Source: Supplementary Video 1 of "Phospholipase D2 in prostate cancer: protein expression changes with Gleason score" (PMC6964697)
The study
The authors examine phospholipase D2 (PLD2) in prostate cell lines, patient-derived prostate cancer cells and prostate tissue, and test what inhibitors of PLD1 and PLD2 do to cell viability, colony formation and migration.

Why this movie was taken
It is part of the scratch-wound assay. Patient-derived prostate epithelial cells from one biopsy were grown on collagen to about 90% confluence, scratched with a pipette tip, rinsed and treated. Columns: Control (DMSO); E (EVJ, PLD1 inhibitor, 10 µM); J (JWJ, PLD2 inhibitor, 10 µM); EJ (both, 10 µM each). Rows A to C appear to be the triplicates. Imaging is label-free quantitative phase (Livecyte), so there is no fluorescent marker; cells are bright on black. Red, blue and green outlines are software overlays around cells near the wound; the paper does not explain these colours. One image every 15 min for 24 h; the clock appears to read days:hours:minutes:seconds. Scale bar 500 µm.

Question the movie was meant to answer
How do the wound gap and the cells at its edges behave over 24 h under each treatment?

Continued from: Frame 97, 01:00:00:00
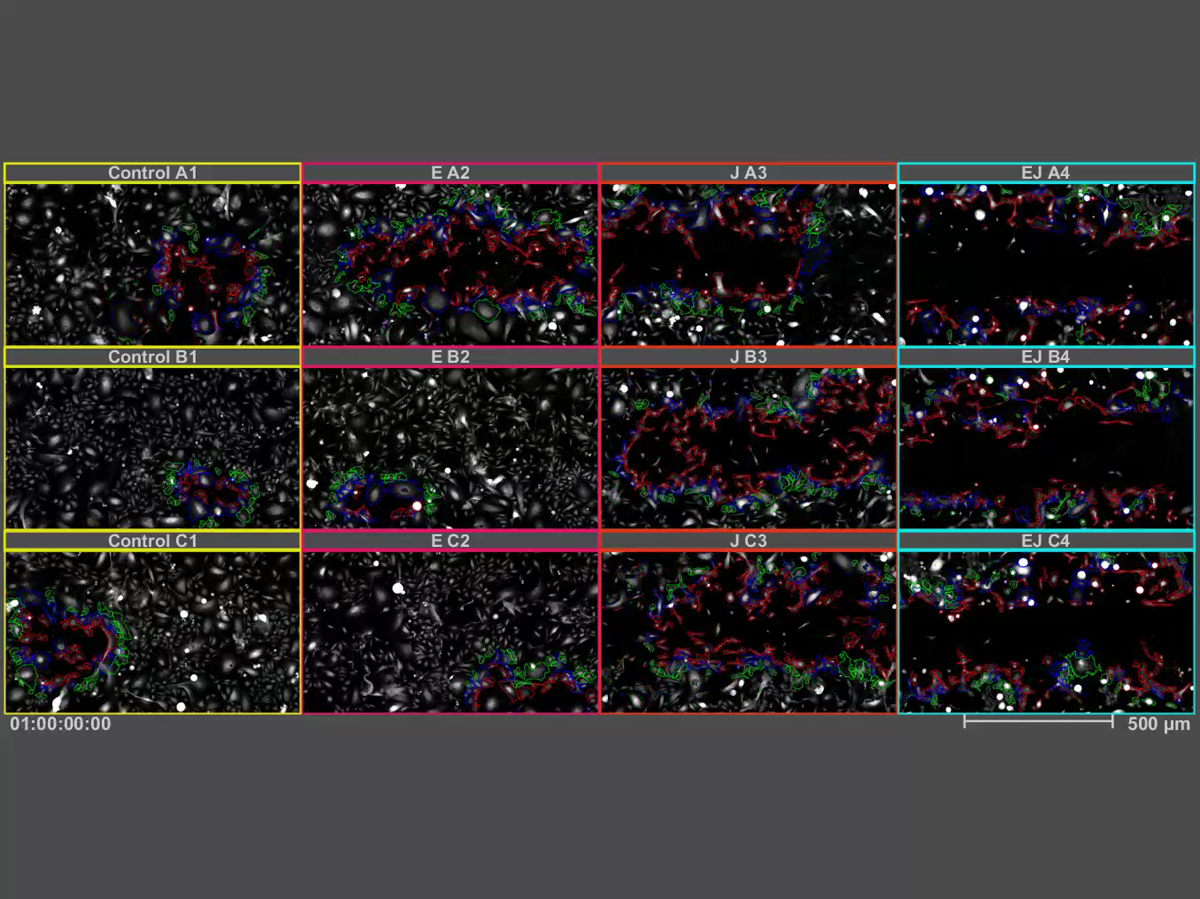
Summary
Patient-derived prostate epithelial cells lost neighbours along a strip and recolonised it mainly as individuals. In epithelia generally, a free edge triggers actin-driven protrusion and integrin-based crawling, and PLD-made phosphatidic acid supports actin rearrangement, membrane traffic and migration (PMC6401089). The gaps began unequal, roughly 200 to 320 µm wide. By 3 h, control border cells had polarised; by 6–8 h, small elongated cells from opposite margins mingled in Control B1 and part of C1, while large flat cells mostly stayed behind. EVJ wells B2 and C2 kept pace, and Control A1 caught up after about 9 h. The last pockets of Control B1 and E B2 filled at about 20–22 h, leaving a sparse layer without a visible tight sheet. E A2 gained few cells after about 10 h. Under JWJ, single cells entered the gap slowly from early on, few reaching its middle. Double-treated cells protruded but left nearly bare central strips at 24 h. Cells in view roughly doubled in the faster control and EVJ wells without the margins thinning, rose by about 40% under JWJ and hardly changed with both drugs, so division or entry from beyond the field added cells. One division was seen in Control B1.

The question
The movie answers partly. It shows how the gaps and edge cells behave. Control C1 and E C2 reach about the density of their margins by 17 h 30 min, Control B1 and E B2 by the last hours, and Control A1 approaches it but keeps a sparse slot. E A2 stays broadly open at 24 h and overlaps the best JWJ well, J B3. JWJ wells fill slowly and incompletely, and double-treated wells stay open in all replicates. The frames at 4 h 45 min, 10 h 30 min, 17 h 30 min, 21 h 45 min and 24 h show this.

It does not establish why. Slowing fits a PLD2 contribution with possible PLD1 compensation. However, in ovarian cancer lines loss of PLD1 slowed wound closure while loss of PLD2 sped it up (PMC9658871), so the roles depend on the cell type. Cell number lagged along with closure, and thick, round cells were already more common in some J and EJ wells, so reduced growth, toxicity, poor attachment or starting health remain possible. The software's outline often marks sparse patches or faint background instead of a wound edge.

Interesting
1. Small cells colonise while large, flat cells stay behind, and small cells also become more numerous. They could be less differentiated, faster-moving and dividing cells. I am fairly confident of the behaviour, not of the identity. Single-cell tracking with division scoring, followed by staining for basal, luminal and senescence markers, would test this, and blocking division would separate growth from crawling.

2. Under JWJ and the combination, edge cells become long and slender yet gain little ground. Adhesion turnover or rear retraction may fail while protrusion continues; in dendritic cells, PLD2 activity maintains podosomes, which are actin-based adhesions (PMC6401089). Confidence is moderate for the shape and low for the mechanism. Live imaging of paxillin and actin, with PLD2 knockdown and exogenous phosphatidic acid as a rescue, would test it, alongside a viability dye.

3. Row A tends to lag: Control A1 and E A2 are slow within their treatments although their gaps were among the narrowest at the start, and J A3 and EJ A4 stay wide. Local cell mix, density or plate position may matter as much as some drug effects. I am moderately sure of the pattern, less so of the cause. Randomised well positions and counts of small and large cells before scratching would test it.

